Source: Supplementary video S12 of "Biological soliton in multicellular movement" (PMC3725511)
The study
The authors film starved cells of the cellular slime mould Dictyostelium discoideum, mainly the non-chemotactic mutant KI-5, which does not aggregate as wild type does, and study how its cells move collectively on agar.

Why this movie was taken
To look at higher magnification at cells when two separate moving multicellular groups of KI-5 meet. The cells include KI-5 transformed to express monomeric red fluorescent protein (RFP), but this file is the phase-contrast recording, so RFP is not visible; the matching fluorescence recording is a separate movie (S13). Single greyscale panel with black side borders. The methods describe an agar overlay for higher-magnification movies. Recorded over 75 min and compressed to 6 s; about 72 of the 180 frames are distinct, so roughly 1 min per distinct frame (estimated). No clock or scale bar is visible in the first and last frames; the scale is not stated.

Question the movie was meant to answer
How do the groups, and the cells within them, behave before, during and after they meet?

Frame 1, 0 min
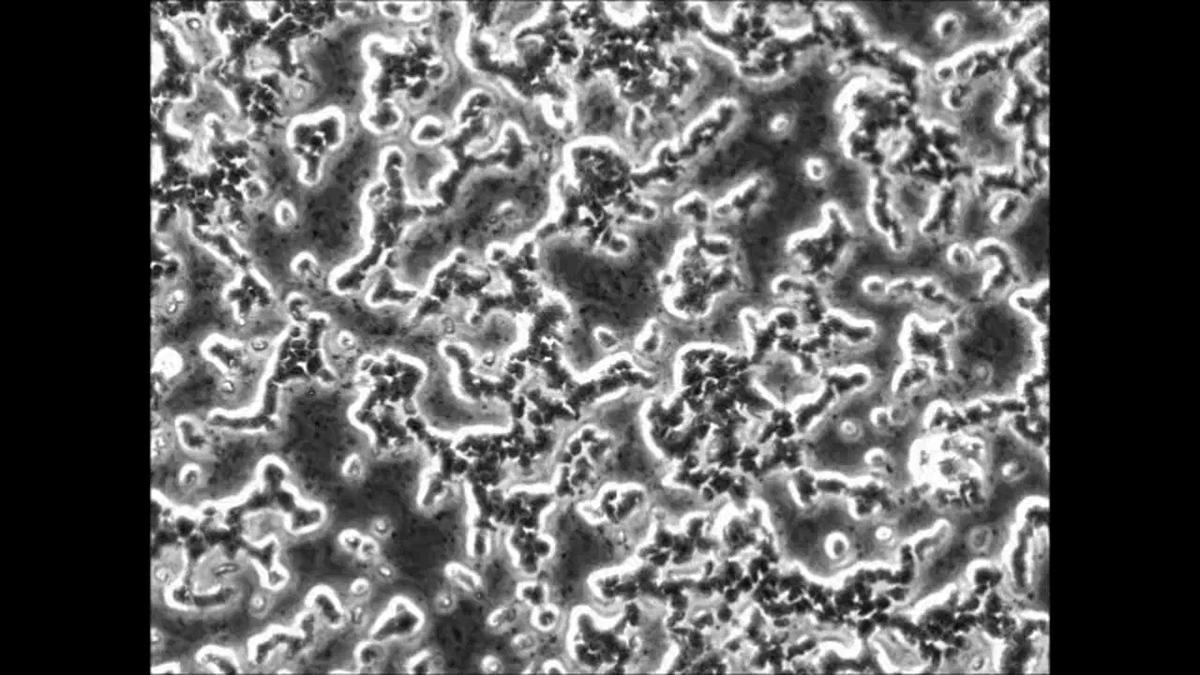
These starved KI-5 cells have gathered into local, touching groups without being drawn to a common centre. Dark amoebae lie packed in irregular clumps and branching strands, one to several cells wide, among bare agar and scattered single cells. The bright phase halo runs around whole groups and is weaker between neighbours, consistent with close contact, though it cannot show adhesion molecules.

In wild-type Dictyostelium, starvation switches on cAMP signalling: cells relay pulses, crawl up the gradient by actin-driven protrusion and rear contraction, and join head to tail in streams leading to a mound. Adhesion proteins such as DdCAD-1, csA and TgrB1/TgrC1 help hold them together. KI-5 lacks this chemotactic gathering, so any coordinated travel probably depends more on contact between cells, through adhesion, pushing or following a neighbour.

The experiment asks what happens when two such groups meet: they could merge, stall, deflect each other or pass on, and their cells could stay together or mix. At present the strands form a patchy network with no radial streams or mound. Two opposing groups cannot yet be told apart, and a single frame gives no direction of travel. Without the RFP signal, cell origin must be inferred by following movement.

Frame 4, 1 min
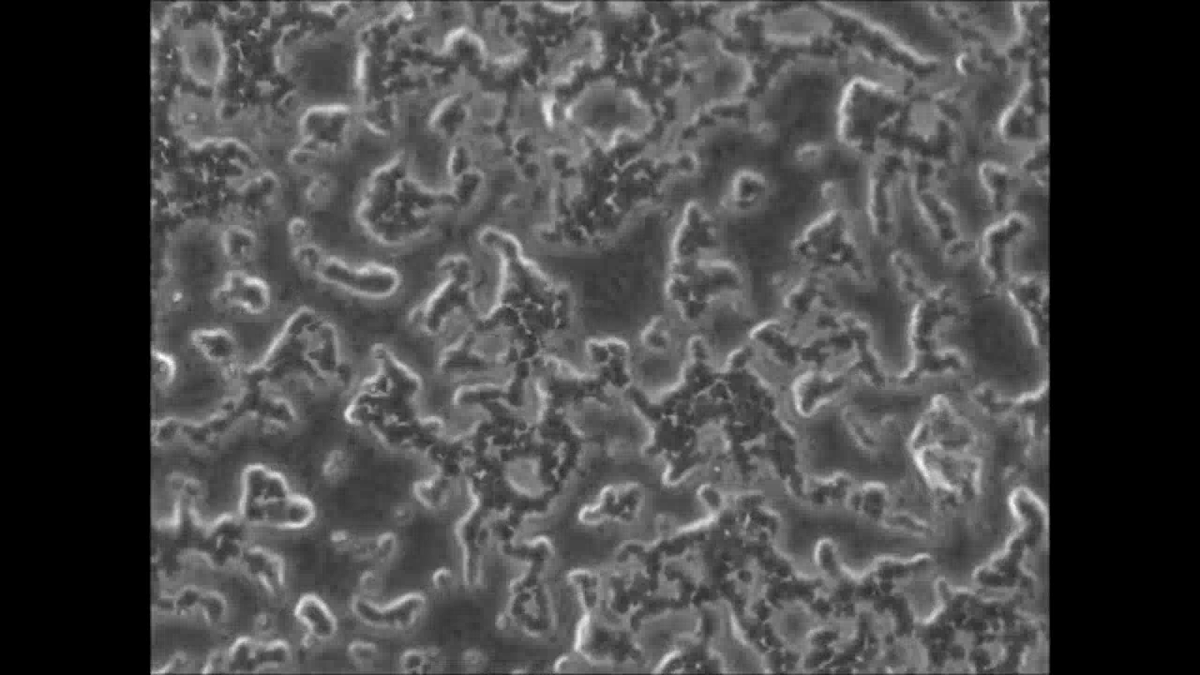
The KI-5 network is being remodelled locally rather than drawn to a centre: strands break, join and shorten while most clumps stay roughly where they were. Left of centre, a long branched strand has given way to a compact clump and a separate short rod. The link between the upper-central clump and the groups below it has opened, and farther down cells now encircle a bare patch. Such changes fit cells crawling by actin-driven protrusion while gripping neighbours: contacts hold some files together, and pulling in different directions probably parts others.

The change arrives in one step because successive images are about a minute apart. That is time enough: in other work KI cells crawl at about 0.3 to 0.4 µm per second, roughly 20 µm a minute (PMC7213982), so each cell can move by one to two of its own lengths and break or make a contact between images. Contrast drops at the same step, so the faded halos and fewer visible single cells do not prove tighter adhesion or recruitment. No two travelling groups can yet be identified.

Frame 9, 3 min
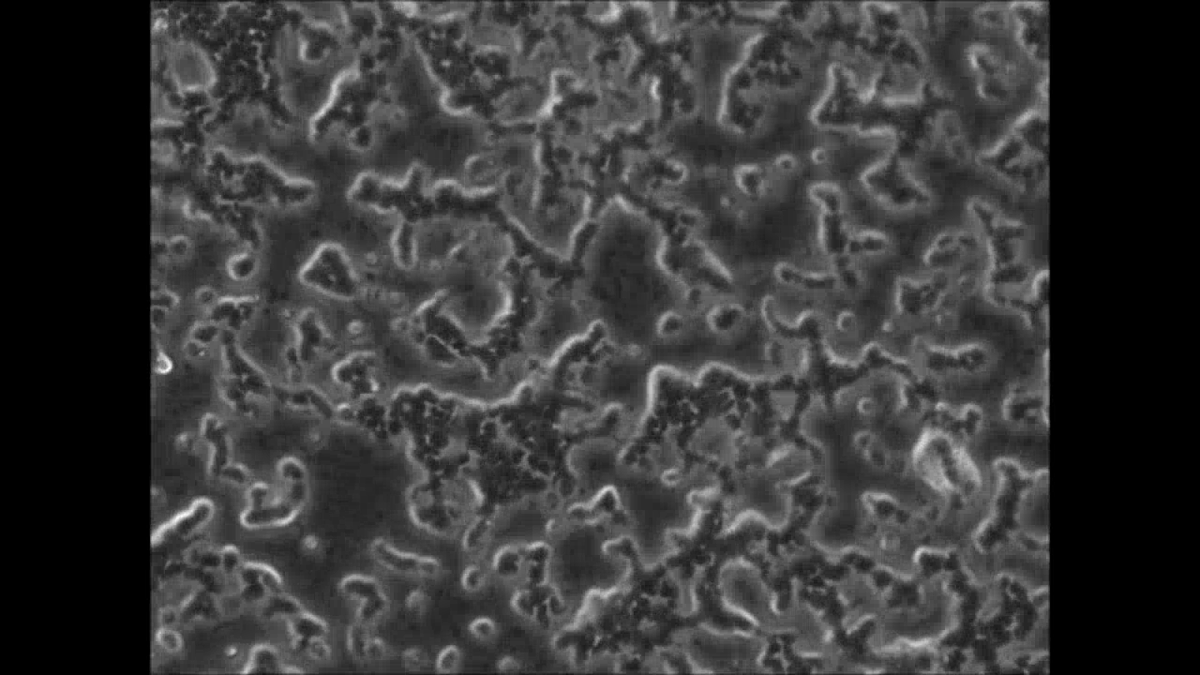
The KI-5 cells keep trading neighbours, and loose clumps are now being drawn out into longer files and bands. Left of centre, a compact clump first spreads into a star, then gives way to a long file connected to a strand descending toward the centre. Just below, the central clump separates from the group beneath it and opens into an arc around bare agar, while the nearby rod rounds up into a compact triangle. Probably, crawling cells that hold onto neighbours pull their groups into files, while poorly attached links part.

The two groups across the middle now have a smoother, haloed upper margin with cells crowded behind it and a ragged lower side. Such asymmetry could mean that cells are beginning to share a leading edge, but neither group yet advances steadily, so this is only a hint. There is still no common centre, and no meeting of travelling groups. The amount of rearrangement between successive one-minute images is what single cells crawling about a body length a minute would give, so nothing faster than crawling is needed.

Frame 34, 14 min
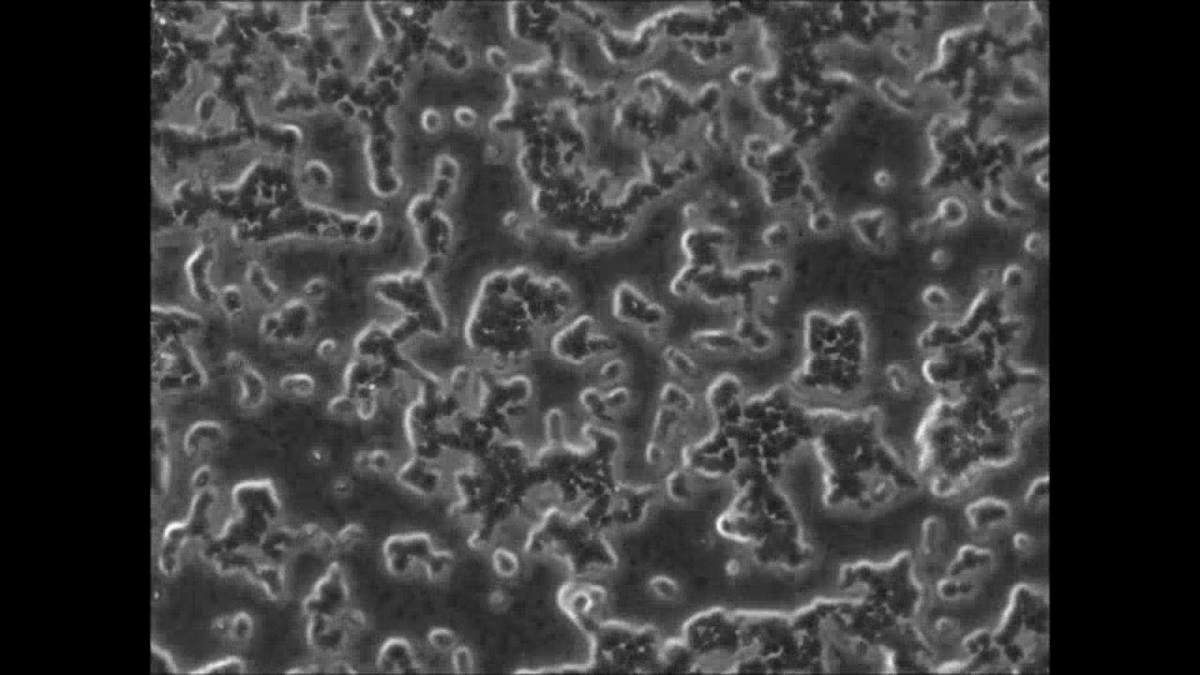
The KI-5 cells are still joining and leaving one another, but dense cores now outlast the thin files between them. The central group keeps a packed core while its arms change. By 11 to 12 min a file bridges it to the group on its right; by 14 min the bridge is gone and the two cores remain apart. Contact therefore does not commit groups to merging. Probably, cells surrounded by neighbours share many adhesive contacts, while a file one or two cells wide parts easily when its ends pull apart.

More cells now sit in compact islands with wider bare agar between them, including a squarish block that seems to have detached from the right-hand group. The upper-central group has formed a U whose smooth lower rim shifts slightly downward, possibly the start of shared travel. The central group, however, has not advanced upward and its upper margin is now notched, weakening my earlier suggestion of a leading edge there. No encounter between steadily travelling groups has occurred.

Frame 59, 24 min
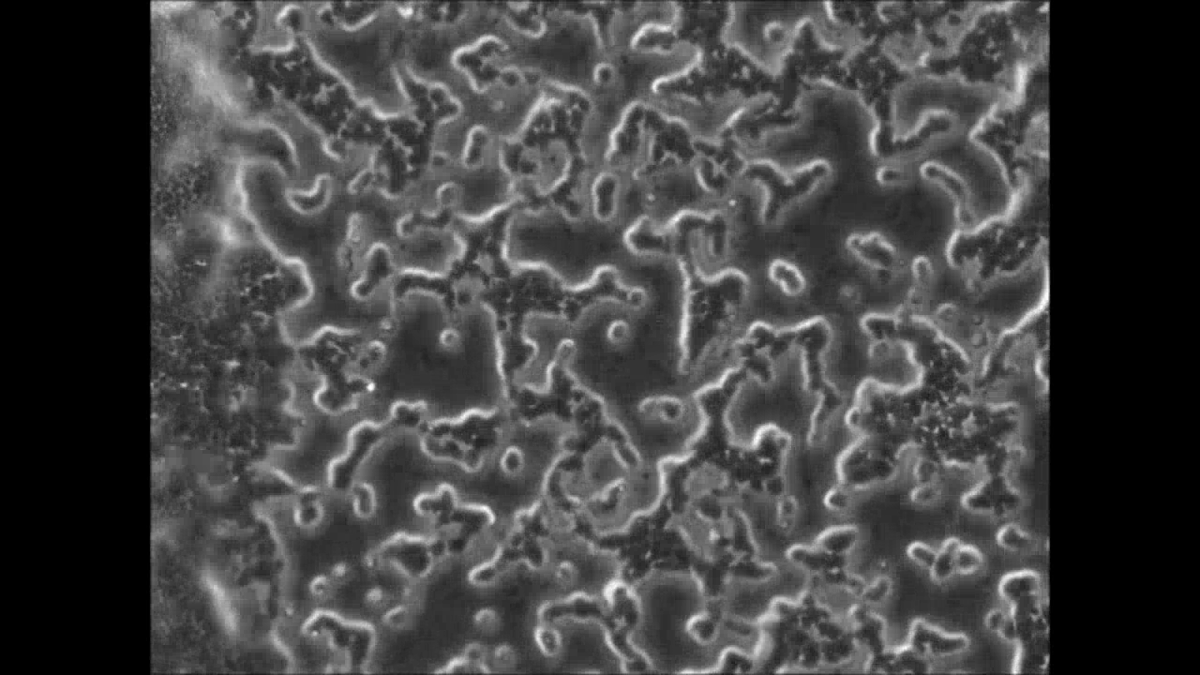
A large multicellular KI-5 group is now travelling in from the left, probably the first of the two groups this experiment is about. Dense cells appear along that edge by about 19 min, and by 24 min they form a continuous sheet whose lobed, haloed front has advanced many cell widths. Hazy bright patches behind the front suggest that cells are piled above the focal plane. Since there is no common centre, contact and pushing probably keep cells moving together, though phase contrast cannot show which. Some strands and clumps ahead now touch the front, so the group may be absorbing cells as it goes.

Ahead of it, the network still reshuffles without following the front. The packed central core and squarish block have dissolved into branching files, so my claim that dense cores persist was too strong. Those clumps were probably not the travelling groups I was looking for. A second group cannot yet be identified, and no meeting has occurred.

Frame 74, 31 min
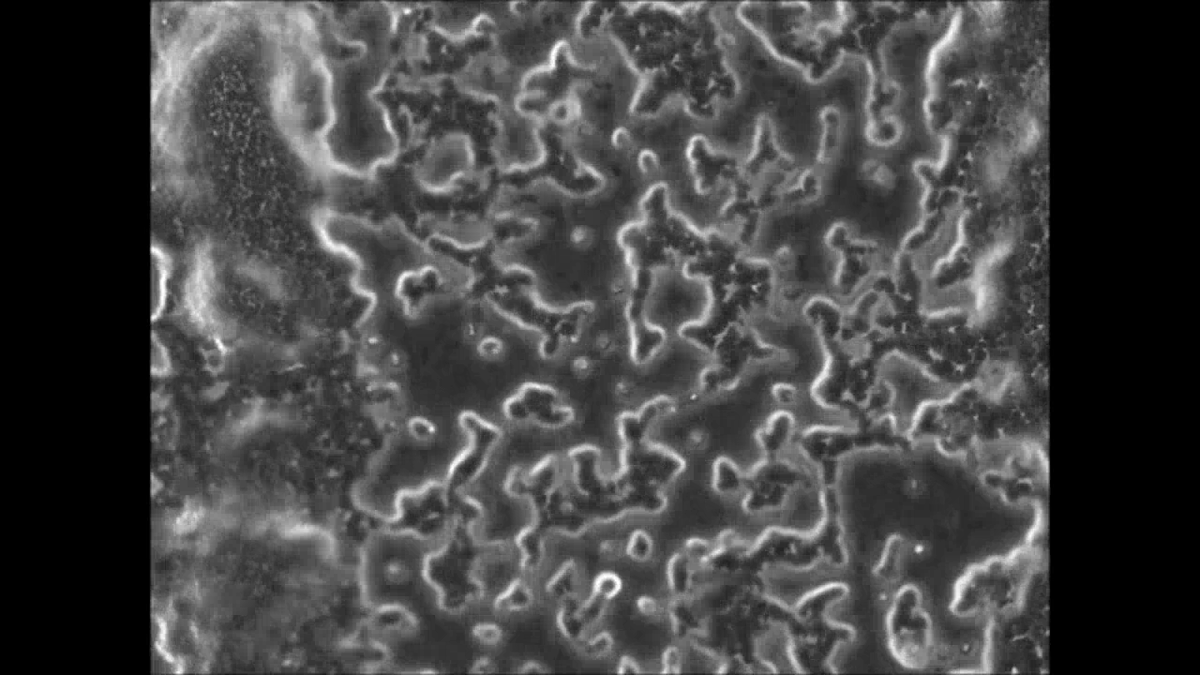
A second multicellular KI-5 group is now coming in from the right, so the two groups probably destined to meet are both in view. Its cells thicken along that edge from about 28 min, and by 31 min they form a dense, hazy-topped sheet with an uneven front.

The left-hand group keeps advancing, by roughly six to eight cell widths, which at the labelled pace is close to ordinary crawling speed. Its upper front thickens into a haloed ridge around tightly packed cells, probably because cells crowd and climb over one another. Strands just ahead join the front by 29 to 31 min, strengthening the idea that it takes in cells as it travels. Haloed gaps opening at its far left could be its rear edge, making it a band rather than an endless sheet.

Between the groups, the network reshuffles without streaming toward either, arguing against long-range attraction. A broad gap remains, and they have not met.

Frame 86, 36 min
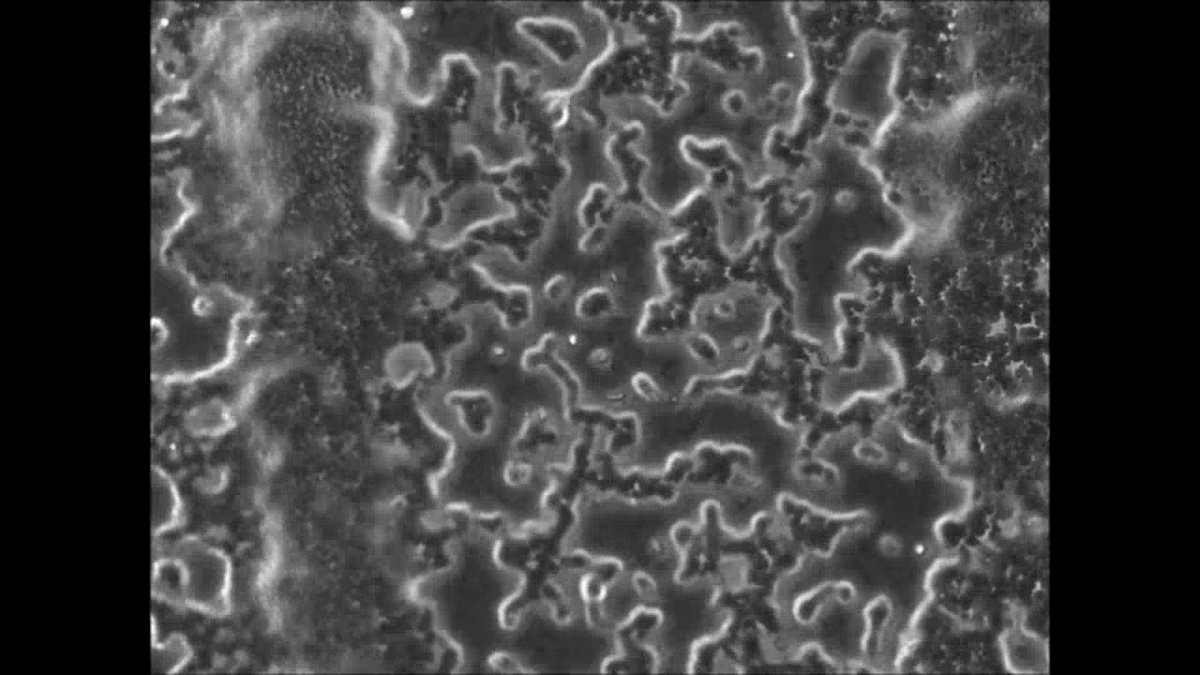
The left-hand KI-5 group is now clearly a travelling band: its cells advance together at the front while its rear pulls away. From about 33 min the gaps behind it widen into bare agar with a haloed edge and only a few small clumps left behind, confirming the rear edge I suspected. The tightly packed core and the front both shift rightward by several cell widths, again near ordinary crawling speed, so crawling cells could carry the band without any faster process.

Cells already lying ahead become part of the front. Strands first touch it, then the bare pockets between them shrink or are enclosed as cells fill in. In other work on KI cells, followers track a neighbour's tail by contact, a process involving TgrB1; that could align this band, but phase contrast cannot test it.

The right-hand group also advances, covering much of the bare patch before its lower front. The gap narrows from both sides, yet the groups have not met.

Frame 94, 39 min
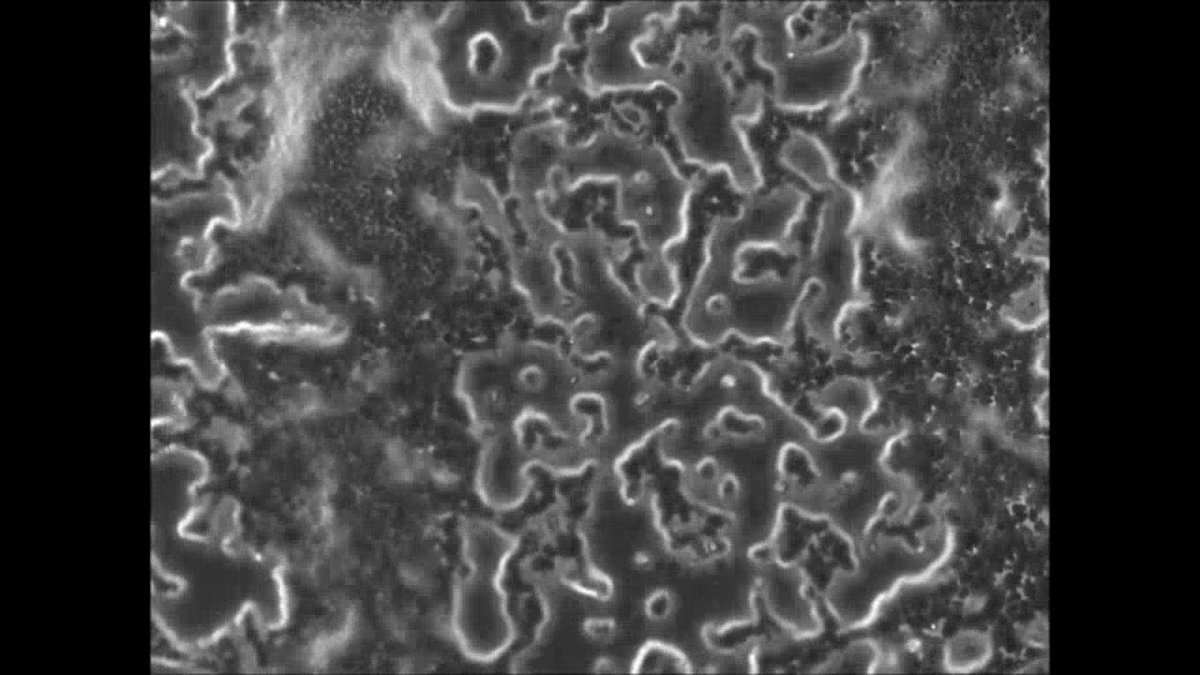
Both KI-5 groups keep closing on each other, and each now looks like a band with a front and a rear. The left-hand band's packed core has moved rightward by about four cell widths. Its rear withdraws unevenly: a finger of bare agar lengthens into the band, with a strongly haloed lower edge, probably because cells on either side hold together while those between are pulled apart or move on faster.

The smooth ridge at its upper front has broken up where it met strands ahead, leaving a ridge only near the top. That edge was therefore temporary, and cells already lying in the path are being incorporated into the front.

The right-hand group advances several cell widths at mid-height but less lower down, and bare pockets opening behind it are probably its rear. Between them, files now almost bridge the gap, so the first contact may be made through these intermediate cells. The main bodies have not met.

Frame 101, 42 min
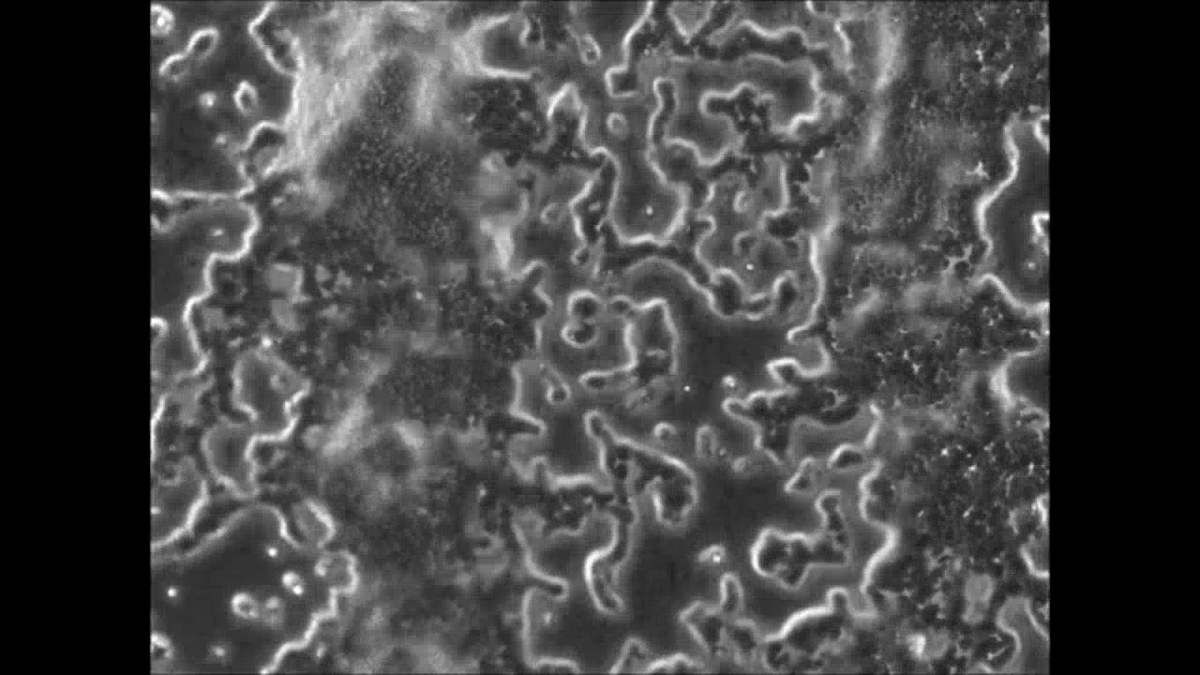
Both KI-5 bands keep closing on each other, and the right-hand group now has a clear rear as well as a front. Bare agar with a haloed boundary opens behind its upper half, while its front moves leftward by several cell widths, most strongly lower down. The left-hand front also advances, and its rear withdraws, leaving rounded single cells and small clumps on the agar. These stragglers suggest that some cells lose contact or fail to keep pace.

The finger of bare agar inside the left-hand band shortens and is gone by 42 min, so it was a temporary tear, not the start of a split. Neighbours probably crawled in and closed it. The hazy pile near the right-hand front likewise curls into a crescent, then a ring, and then spreads, suggesting that cells heap up and resettle as the band moves.

Files between the bands still swap connections, and some touch each front, but the main bodies remain apart.

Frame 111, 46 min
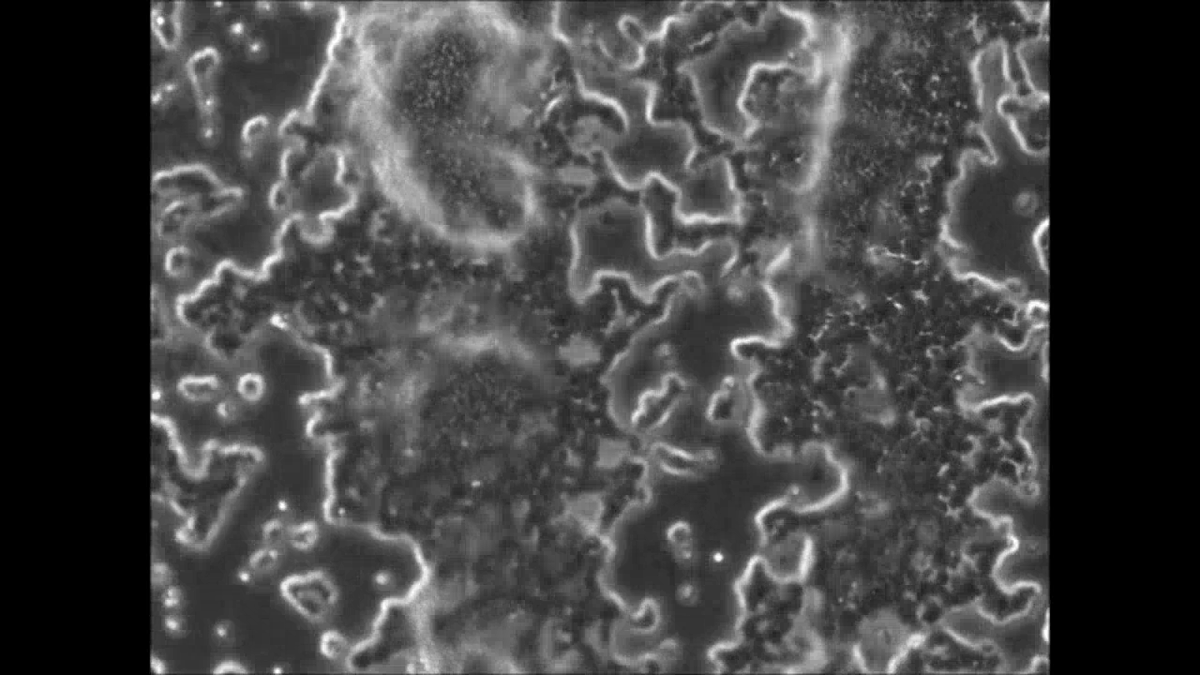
The left-hand KI-5 band is heaping its cells into thick masses while it keeps travelling toward the other band. What I called a single packed core now resolves into two heaps: the upper one gains a broad halo that rounds off its lower end, and a second lies below it. Between them is a thinner bridge where individual cells can be made out. Probably cells arriving from behind crowd and climb onto those ahead, and mutual adhesion rounds up the pile. The heaps move with the band, so they do not look like stationary, wild-type-style aggregation centres.

The band's rear pulls forward by many cell widths lower down, shedding more islands and single cells. Its front takes in the nearest files. The right-hand band also advances, more modestly, and stays looser, with cells and gaps visible through much of it. Intermediate files nearly span the gap at mid-height, but bare agar still separates much of the two fronts, so the main bodies have not met.

